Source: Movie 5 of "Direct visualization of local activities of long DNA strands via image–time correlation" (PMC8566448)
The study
The authors film purified bacteriophage T4 DNA (166 kbp, contour length 57 µm) in a propanol–water solution with an antagonistic salt, and use pixel-by-pixel correlation of intensity over time to quantify how the molecules move. There are no cells.

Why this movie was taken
It is one of several regions cropped from recordings at 1 mM PPh4Cl (hydrophobic cation, hydrophilic anion), chosen around one DNA strand with others in the background. DNA is labelled with the fluorescent dye YOYO-1 and viewed by fluorescence video microscopy with a 100x oil objective at about 25 °C. The camera was black and white; colour was added later: green is high fluorescence (DNA), blue is background. Dye can bleach during filming. Single panel, 370 x 370 pixels; sampling is given as 30 frames per second, but the frames shown have no clock or scale bar.

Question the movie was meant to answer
What shapes do the individual DNA molecules take, and how, if at all, do their shape, position and contacts with one another change over time?

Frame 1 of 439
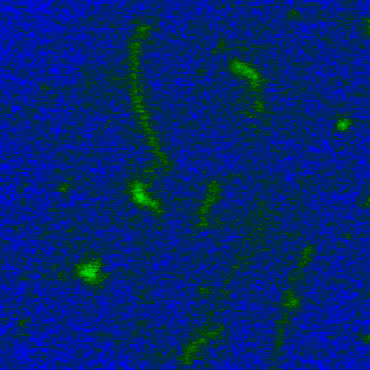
The system is naked phage T4 DNA, with no proteins or cells to fold or move it. Each molecule is a negatively charged, semiflexible polymer, and its shape reflects a balance between thermal agitation, bending stiffness, charge repulsion and solvent quality. In plain water, a 57 µm chain is known to collapse entropically into a fluctuating coil a few micrometres across. Here propanol makes the solvent poorer, while PPh4+ prefers propanol-rich surroundings and Cl− prefers water, so the salt may reorganise the solvent and ions around the DNA. The experiment asks how much each stretch of DNA moves in this mixture.

At the start, very different conformations coexist. One molecule lies drawn out as a long, gently curved, dim strand, while others form a short bent rod, a broad bright cluster and a small compact spot. Because intercalated YOYO-1 roughly reports DNA per unit area, the bright bodies probably hold folded or coiled DNA, and the thin strand spreads its dye along its length. A fainter strand carries a brighter knot, perhaps a partly compacted segment or an overlapping molecule. Defocus, fragments or aggregates could also explain some differences. The long strand's lower end lies close to the bent rod, but contact is unproven. Whether any strand is held to the glass or moving freely, only later frames can show.

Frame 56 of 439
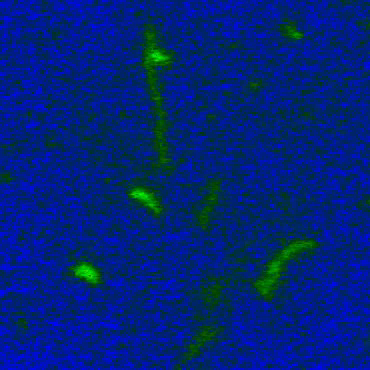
In under two seconds at the stated frame rate, the molecules separate by mobility. The knotted strand shortens by roughly 40% into a thicker, brighter arc as its lower end retracts after about frame 29, while its upper end stays put. This suggests a chain that has lost its lower hold but keeps the upper one, with the freed portion recoiling entropically or folding on itself in the poor solvent; tilt out of focus could add to the shortening.

The long strand stays extended but bows and straightens by thermal bending, so opposing attachments or slow relaxation may hold it open. The bright patch near its top is not local compaction: the upper bent rod became compact, drifted over and now overlaps it, though contact is unproven. The small body at upper right moves toward the upper left too. Two free bodies sharing a direction hint at weak flow, while the other bright molecules, which stay nearby, are probably tethered. The rod below the long strand alternates between spot and rod, and the lower cluster elongates then shortens, consistent with tumbling or reversible refolding. The dim central segment barely moves and is probably stuck.

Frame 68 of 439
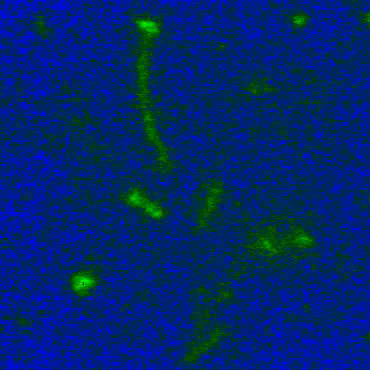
Over about 0.4 s the right-hand arc loses its extended form. Its lower portion draws up toward the upper end, which stays nearly in place, and from about frame 64 the chain spreads into a dim cloud with two brighter patches. This supports one-sided restraint, but the end state looks more like a loose coil than the tight folding I considered earlier; moving out of focus would also spread and dim its dye.

The compact body beside the long strand travels to the strand's upper end without visibly separating. It may be sliding along or loosely bound, though parallel diffusion in projection is possible. The strand's upper half bows while its lower end hardly moves, so that lower end is probably attached.

The short rod reverses its curvature, and the lower cluster opens into an angled, two-armed shape before rounding up again. Such reversibility argues for soft, thermally fluctuating chains, not rigid condensates, although rotation contributes. The dim central segment remains still.

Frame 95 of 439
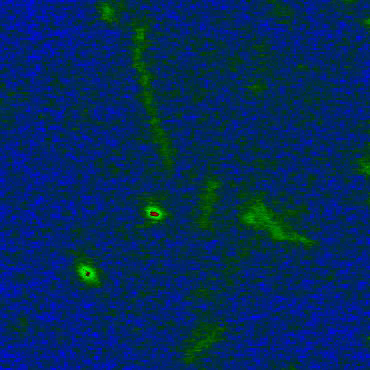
Several chains now look tethered at one end, with the rest swinging and refolding under thermal agitation. The right-hand molecule's cloud was only transient: by about frame 81, under half a second later, the chain lies open as a rod. It then hooks and broadens into a fan with a thin tail, while its lower-right tip barely moves. That pivot supports one-sided attachment, and part of the earlier cloud was probably chain out of focus.

The short rod also keeps its right end fixed. Its free head folds inward, reopens near frame 81, then draws down to a compact spot. The spot's brightness, despite any bleaching, means more dyed DNA per projected area, through compaction or an end-on view; earlier reopenings caution against calling it stable condensation.

The compact body leaves the long strand's tip by frame 81, so any binding was weak, and simple overlap remains possible. The strand flexes, then straightens with both ends nearly in place, favouring restraint at both. A small upper spot drifts and disappears, probably by leaving focus.

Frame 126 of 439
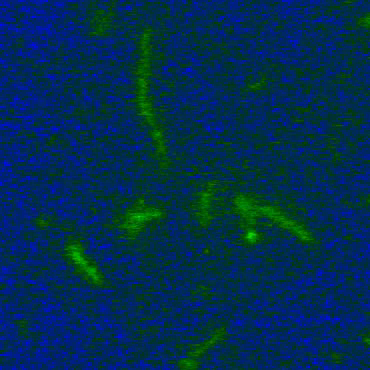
A faint strand gives way near frame 99. Until then it ran, dim and straight, from just above the short strand at the bottom edge to a point beneath the right-hand chain's free head. At frame 99 its upper part is a short bright arm, and by frame 101 that arm has gathered into a small bright body at the strand's old upper end, with only a weak spot near its lower end. This is how a taut chain anchored at both ends should recoil when it breaks or loses its lower hold. The small body therefore probably has its own tether, and its nearness to the right-hand chain need not mean contact.

The two bright compact bodies unfold within about a second, so their tight states at frame 95 were not stable condensates. The lower cluster lengthens into a rod by about frame 111, its lower-right end nearly fixed. The short rod opens, contracts, then spreads into a dimmer fan about its fixed right end. The right-hand chain alternates between arch and broad haze around its fixed tip.

The long strand's upper tip thickens near frame 105 because a defocused free coil crosses it and reappears on the other side; the tip itself holds its place.

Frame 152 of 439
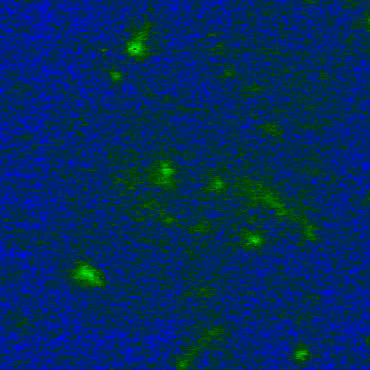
Two more strands fail in quick succession. The dim central segment is whole at frame 132 and gone at 133, leaving spots at its two former ends, so "stuck" may have meant held taut. The long strand follows between frames 136 and 137: a gap opens near its middle, and the two pieces recoil in opposite directions toward their outer ends. The lower piece draws into a short body almost at once; the upper shortens over roughly half a second into a bright spot with a faint tail. Both strands were probably stretched between attachments, and scission let entropy coil each half. YOYO-1 sensitises light-induced double-strand breaks in single T4 DNA molecules (PMC5561226), a likely cause here, although no control in this movie tests it and separation of overlapping molecules is possible.

The short rod compacts, then from about frame 144 dissolves into haze; its bright fixed end disappears and only a faint spot marks its place. It probably broke or detached near its attachment, though a large expansion out of focus is possible.

The lower cluster contracts toward its fixed lower-right end. Dark centres in bright bodies are probably display clipping, not DNA toroids.

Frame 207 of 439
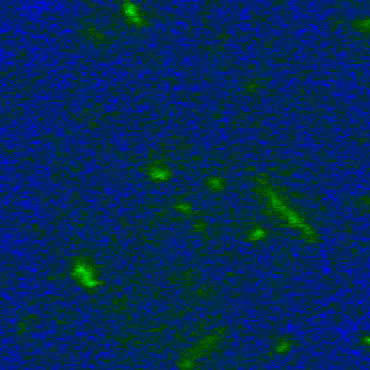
The broken strand does not rejoin over these roughly 1.8 s, which supports scission over a momentary loss of focus. Its upper piece moves farther outward as a compact body, opens around frames 189–198 into a shallow arc lying across the original strand's direction, then shortens again. The recoiled DNA is thus still a flexible, fluctuating coil, not a stable condensate. Its lower-right end keeps close to the strand's original upper end, so the old attachment probably still holds it. The two spots left by the dim central segment also stay in place without a visible bridge, as expected if each remnant is anchored.

The right-hand chain gathers from haze into a rod by frame 161 and pivots on its lower-right end; its free end thickens and hooks before straightening. The lower cluster opens into a slim rod, collapses near its attachment at frame 198, then reopens, probably by thermal motion.

The haze left by the short rod thins and shifts toward the upper left, as a released coil leaving focus would, and the rod does not return. The compact spot beside it by frame 179 sits where the long strand's lower end was attached, so it is probably that strand's lower piece, still tethered.

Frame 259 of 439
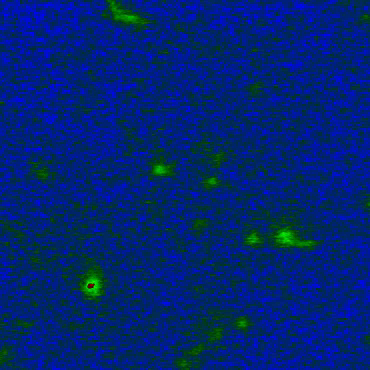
The right-hand chain loses its free end between frames 238 and 239. It first stretches to its longest recent form, straightens by frame 233 and folds into an arch by 237. Then its outermost part separates as a small body, which moves over to the stationary spot near the centre by frame 242 and on past it. The tethered remainder spans little more than half its earlier length and carries about a third less dye, then folds into a compact head with a thin tail to the same fixed tip. Scission is the simplest reading; release of a second molecule that had been riding on the chain would look similar. The small body beneath comes very close at frame 242 but stays separate.

The lower cluster keeps drawing in toward its attachment. It bends, rounds up by frame 224, and is compact and mostly saturated from frame 233 onward, a longer hold than its collapse at frame 198. Poor solvent may favour this folding, but earlier reopenings argue against stable condensation, and a diffuse halo until about frame 251 suggests defocused DNA adds to its brightness.

The broken strand's upper piece keeps bending, further evidence of flexibility.

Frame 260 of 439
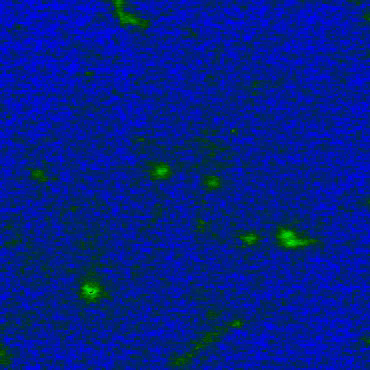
Over a single frame, about 33 ms at the stated rate, no molecule changes state: there is no new break, release or contact. The chains probably shift only by thermal fluctuation, as expected when a long DNA coil relaxes far more slowly than this interval. The lower cluster stays compact beside its attachment. Its slightly lower saturation is not evidence of unfolding, because the whole background also drops, which points to illumination or display scaling.

The right-hand chain keeps its compact head and thin tail to the fixed tip, and the small body beside it remains separate. The broken strand's upper piece bends more sharply into an angled shape, again showing flexibility. Near the bottom edge, a faint row of patches now reads as a nearly continuous line ending close to a small spot. This may be one extended, partly defocused chain, but the signal is too near the noise to establish that the spot belongs to it.

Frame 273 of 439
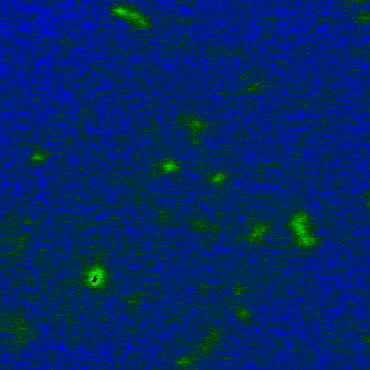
The right-hand chain reopens, reorients and stretches again within about 0.4 s, so its head-and-tail form was another transient fold. The chain loosens into a wavy body, spreads into two lobes, gathers by frame 267, then extends as a thick rod. Its lower-right tip stays nearly fixed throughout, as expected for a tethered coil driven by thermal motion. The neighbouring small body stays separate but elongates at frame 271 and then spreads, so it is probably flexible DNA too, not a rigid particle.

The lower cluster elongates modestly between frames 264 and 271 before rounding up, showing that its prolonged compact state remains deformable. The broken strand's upper piece shortens into a compact body, then reopens as a rod. Its lower-right end barely moves, making a tether there plausible. Near the bottom, the small spot shifts independently of the faint line, weakening my suggestion that they form one chain, though defocus could hide a link.

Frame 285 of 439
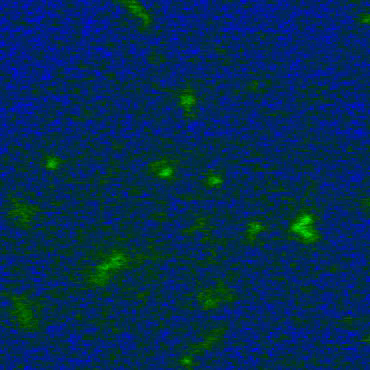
The lower cluster unfolds within about 0.3 s, ending its longest compact spell. Its saturated spot starts to loosen by frame 277, dims as the DNA spreads, then becomes a two-lobed body, an arc and a rod. Such rapid reopening makes the compact state more likely a long-lived thermal fold than stable condensation, though an end-on view may have exaggerated its tightness. The rod now reaches up and right from the compact position, the other side from its earlier extension, as expected if the chain swivels around a tether there.

The right-hand chain curls, straightens, then folds into a V against its fixed tip. The upper piece swings steeply and partly leaves the field, so its length cannot be judged.

Above the central pair, a small body sharpens, blurs and regathers while moving away, probably a free coil diffusing through focus. Near the bottom, the faint strand and small spot look continuous around frames 275–277 but separate by frame 279, so a lasting link remains unsupported.

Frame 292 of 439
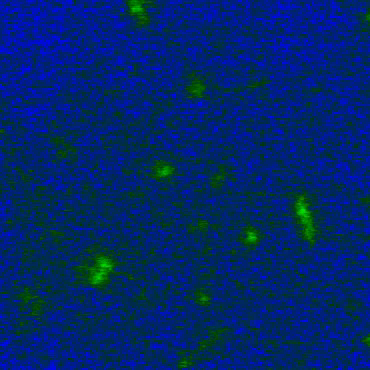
The tethered chains keep exchanging shapes by thermal motion over about 0.23 s. The right-hand chain opens from its V into an arc by frame 287, shortens with a thicker free head, then straightens into a slim rod at frame 292. Its lower-right tip hardly moves, so the attachment survives another complete refolding. The lower cluster swings from a slanted to a steeper rod, then draws into a shorter, thicker body, while its lower-left end stays nearly fixed, in keeping with swivelling around a tether there.

The small body at far left spreads, regathers at frame 290, then nearly vanishes while drifting upward. That recovery argues against bleaching alone and suggests a mobile coil changing shape or crossing focus. One of the central pair also dims in place, while its partner stays bright.

Near the bottom, the small coil that had met the faint strand now hangs clear above it in every frame, with dark solvent between, while the strand keeps its line. The two are probably separate molecules that only passed close or overlapped in projection.

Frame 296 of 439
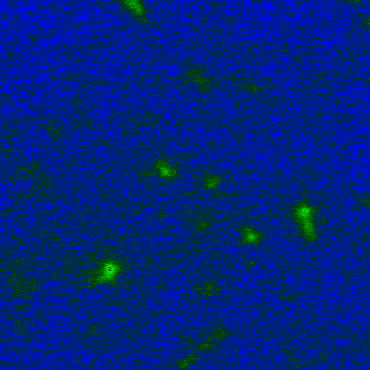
The lower cluster folds up again within about 0.07 s, so its extended state at frame 292 was as temporary as its compact ones. The two-lobed body rounds up at frame 293 and becomes a small, saturated spot by frame 294, as dyed DNA gathers into less projected area; an end-on view may add to this. By frame 296 the bright mass has shifted slightly away from the attached lower-left end, leaving a faint tail pointing back to it, as expected if a compact head still swings on its tether.

The right-hand chain draws in its free end, bends at frame 294, then straightens at frame 296 into a shorter form with a compact head. Its lower-right tip stays nearly fixed.

The dim central body regathers from frame 293 close to its former place, so its fading was mostly defocus or spreading, not bleaching. Near the bottom, the faint strand keeps its line and the small coil above it stays apart, which again favours two molecules.

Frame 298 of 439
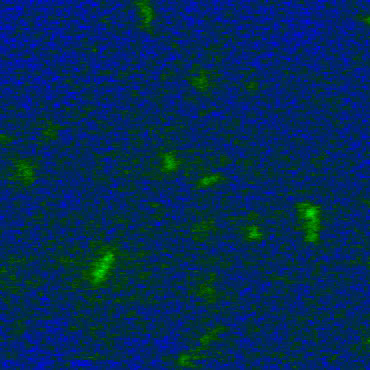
The lower cluster unfolds again within about 0.07 s, so its compact head at frame 296 lasted only a few frames. The saturated spot becomes two-lobed at frame 297, then a slanted rod, while the lower-left end stays nearly fixed. This is the same swivelling, tethered chain, and thermal motion is enough to explain it. The background changes too, so the rod's shape is better evidence of unfolding than its lower peak brightness.

The right-hand chain lengthens slightly at frame 297, then stands more upright as its free head broadens and bends sideways over the nearly fixed lower tip. The small body beside it spreads and regathers without touching it.

The far-left body regathers after nearly vanishing at frame 292, which favours defocus or spreading over bleaching. One of the central pair stretches into a short rod, so this small remnant is also flexible. The broken strand's upper piece steepens, and its lower end dips only slightly farther into the field, a shift small enough for a flexible piece still tethered there.

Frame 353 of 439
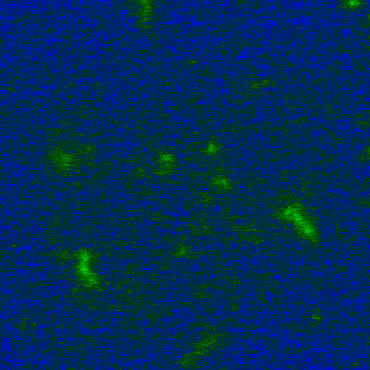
The small body beside the right-hand chain loses most of its DNA signal around frames 320–326. It spreads into haze that shifts toward the upper left, and only a weak spot is left in its place. Expansion out of focus could begin this, but the brightness does not return by frame 353, so a further break or partial release is more likely.

The two bright chains keep refolding over about 1.8 s, each still confined to its anchor. The lower cluster curls, collapses into a saturated spot at its attachment by frame 316, reopens into an upright rod by frame 335, thickens, and ends as a bent rod leaning left instead of right. Its base hardly moves, so the "lower-right" and "lower-left" fixed ends I named earlier are probably one tether with the free chain swinging over it. The right-hand chain spreads into dim haze at frame 325, then regathers as a rod by frame 335, which favours expansion or defocus over bleaching; its lower tip stays put.

The central pair fluctuates in place, as anchored remnants would. The small coil near the bottom moves off toward the upper left and away from the faint strand, which stays extended: they were separate molecules.

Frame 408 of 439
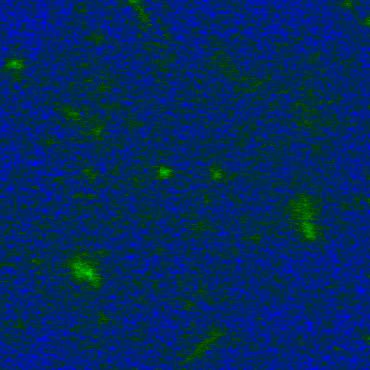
A weak common drift toward the upper left now shows in the molecules that are free to follow it. Over about 1.8 s the far-left coil gathers from haze into a spot while travelling steadily that way, late in the interval at about one rod length per second, and most other small bodies shift similarly, though matching faint bodies between views is uncertain. The neighbouring region of the same recording (Movie 6) drifts upward and leftward too. Independent diffusion would not favour one direction; what drives the solution is not shown.

Both bright chains reach up from nearly fixed lower ends, downstream of their anchors, as weak flow biasing thermal motion would produce. The lower cluster folds from a left-leaning rod into a short hook by frame 371, reopens upright by frame 390, then leans left and shortens. The right-hand chain swings upright, then its free portion spreads into dim haze above its bright tip.

The broken strand's upper piece keeps its lower end nearly still while its outer part sweeps, as expected of a tethered fragment. The central pair holds position, and the bottom strand stays straight, probably restrained at both ends.

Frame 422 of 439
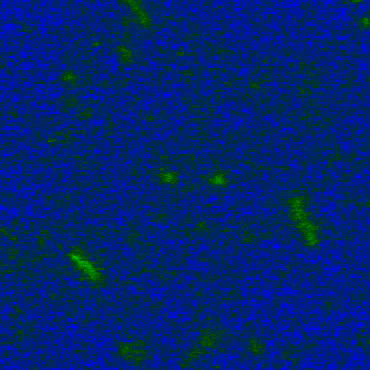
No anchored molecule is lost over about 0.5 s. The bottom strand keeps its place and its two ends: it bows gently near frame 420 and looks thicker and patchier at its upper end by frame 422. Other dim bodies now pass close by, so overlap is the likeliest reason for the patch; slack in the chain or defocus could add to it.

The bright chains keep refolding over nearly fixed lower ends. The right-hand chain regathers from haze into a rod, compacts its head at frames 413–415, spreads again, then reopens as a wavy rod. The lower cluster alternates between headed and extended forms, ending as a slim rod leaning upper left.

The far-left coil exits leftward and another coil rises toward the upper left after frame 415, in line with the drift, but the one below the upper piece largely lingers. Diffusion is therefore still comparable with the flow over so short a time.

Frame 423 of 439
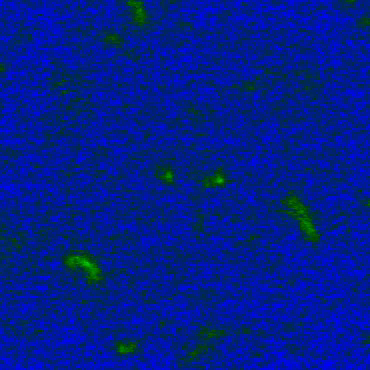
Over a single frame, about 33 ms at the stated rate, the tethered chains only change shape; none breaks, detaches or makes a clear contact. The lower cluster bends from a slim rod into an arch as its free end curls over and thickens, while its base stays put. A bend this fast is plausible for thermal motion of a flexible chain's free end. The right-hand chain straightens slightly over its nearly fixed lower tip, and the central pair holds position, with faint flanking haze too near the noise to interpret.

The untethered coils change more. One at upper left almost fades, whereas a broad patch near the bottom gathers into a smaller, brighter body, so uniform bleaching cannot explain both; spreading, compaction or focus can. The coil I said lingered below the upper piece is no longer there, and a patch lies farther to the upper left. That fits the suspected drift, but the jump is large enough that they may be different molecules. The bottom strand is dim and thickened at its upper end but still spans its usual line.

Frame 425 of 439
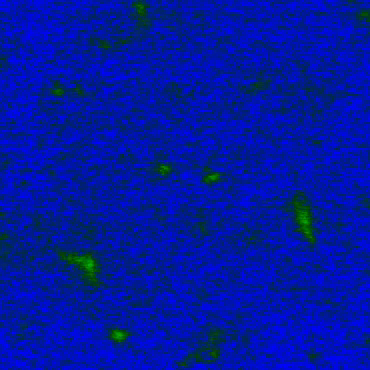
The tethered chains move DNA along their length within about 0.07 s, with no visible break, release or contact. The lower cluster's arch thins at frame 424 as its free end reaches outward. By frame 425 its brightest DNA sits at a sharp elbow, with a dim arm trailing left and a weaker stem to the nearly fixed base. The bend may be gathering slack, though overlap or tilt could also brighten it. The right-hand chain swings upright and slims above its fixed tip.

One of the central pair spreads and dims at frame 424, then regathers almost in place, as a flexible anchored remnant would. The nearly faded upper-left coil returns as two weak patches, so defocus or spreading fits better than bleaching.

The bottom coil rounds up and brightens while moving toward the upper left, but the coil below the upper piece shifts left and slightly downward as it spreads. Diffusion therefore still competes with any weak flow. The bottom strand stays in place, patchy but extended.

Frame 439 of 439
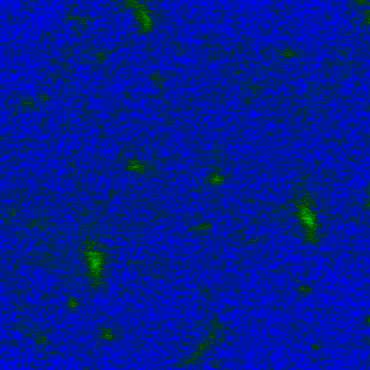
One of the central pair leaves its place. It holds there until about frame 431, then moves left and slightly up, widening the gap to its nearly stationary partner by more than half. It had kept to the spot where the long strand's lower end was attached, so it is probably that strand's lower piece and its tether has just failed, or let out slack; a long flexible tether remains possible. Its direction matches the weak drift.

The bottom coil elongates at frame 427 and becomes two dimmer spots by frame 430, through scission or separation of overlapping molecules. One lingers; the other passes the lower cluster's base at frame 434 and separates, so no lasting contact forms. Another small coil at lower left moves slowly rightward, so diffusion still outweighs the drift for some molecules.

The bottom strand stays anchored, fluctuating between a broad, patchy form and a thin arc. The bright tethered chains straighten, swing and shorten over nearly fixed bases. To the end, these chains remain soft and thermally fluctuating, with no lasting condensation.

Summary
Naked, dye-labelled T4 DNA behaves here as soft polymer chains, driven by thermal motion and shaped by whether each is held. At the start, some molecules are drawn out and others are short and bright. Over 14.6 s, held DNA is lost step by step. From about 0.9 s (frame 29), the right-hand strand's lower end retracts; its old upper end stays put, and the chain later swings above that point. A faint strand running up to beneath it recoils into a small body at about 3.3 s (frame 99). The dim central segment parts at 4.4 s (frames 132–133) and the long strand at 4.5 s (frames 136–137), its halves recoiling. The short rod dissolves into haze soon after. At about 7.9 s (frames 238–239) the right-hand chain loses its free end and thereafter spans little more than half its former length. The small body beneath it loses most of its signal near 10.8 s, and the left member of the "central pair", probably the long strand's lower piece, leaves after about 14.3 s.

The lower cluster stays mostly compact from about 7.7 to 9.2 s (frames 233–277), then reopens. Small coils drift, blur and regather.

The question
The movie answers this partly. Molecules appear as extended strands, rods, hooks, arches, loose clouds and compact spots. Tethered chains exchange these forms within tenths of a second (frames 285–298), around nearly fixed ends (frames 285, 353 and 439). Untethered bodies shift, mostly toward the upper left, and cross focus. The lasting changes are partings and losses, clearest in the long strand (compare frames 1 and 152) and the right-hand chain (compare frames 226 and 251). Compact states reopened, so lasting condensation is not shown.

Contacts remain unresolved: close approaches (frames 68, 242 and 434) ended in separation or could be projection. Depth, molecular identity and absolute size are uncertain, and without a salt-free control the salt's effect cannot be judged.

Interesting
First, three extended strands fail within about 1.3 s, leaving DNA near their former ends, and more DNA is lost later without rejoining. This could mean light-induced scission: YOYO-1 is known to sensitise double-strand breaks in single T4 molecules (PMC5561226). I am fairly confident of scission in the long strand, less so for the others, where detachment or overlap is possible, and the cause is untested here. Varying illumination, dye loading and oxygen scavenging would test it.

Second, the right-hand chain and upper fragment first run downward from their anchors, then later mostly reach above them. Loss of a second restraint plus weak flow explains this well. Free coils share an average drift toward the upper left, here and in the neighbouring region of the same recording (Movie 6), though single coils still wander and the drift is barely detectable in some intervals. Its source is unknown. Tracer beads, a sealed chamber and passivated glass would help, while end labels would show whether DNA ends are what bind.

Third, the lower cluster's long compact spell contrasts with folds lasting only a few frames. A shallow, solvent-assisted folded state is possible, with low confidence, since an end-on view could mimic it and defocused DNA overlaps it for part of the time. Three-dimensional imaging and compact-state dwell times, with and without PPh4Cl, would test this.

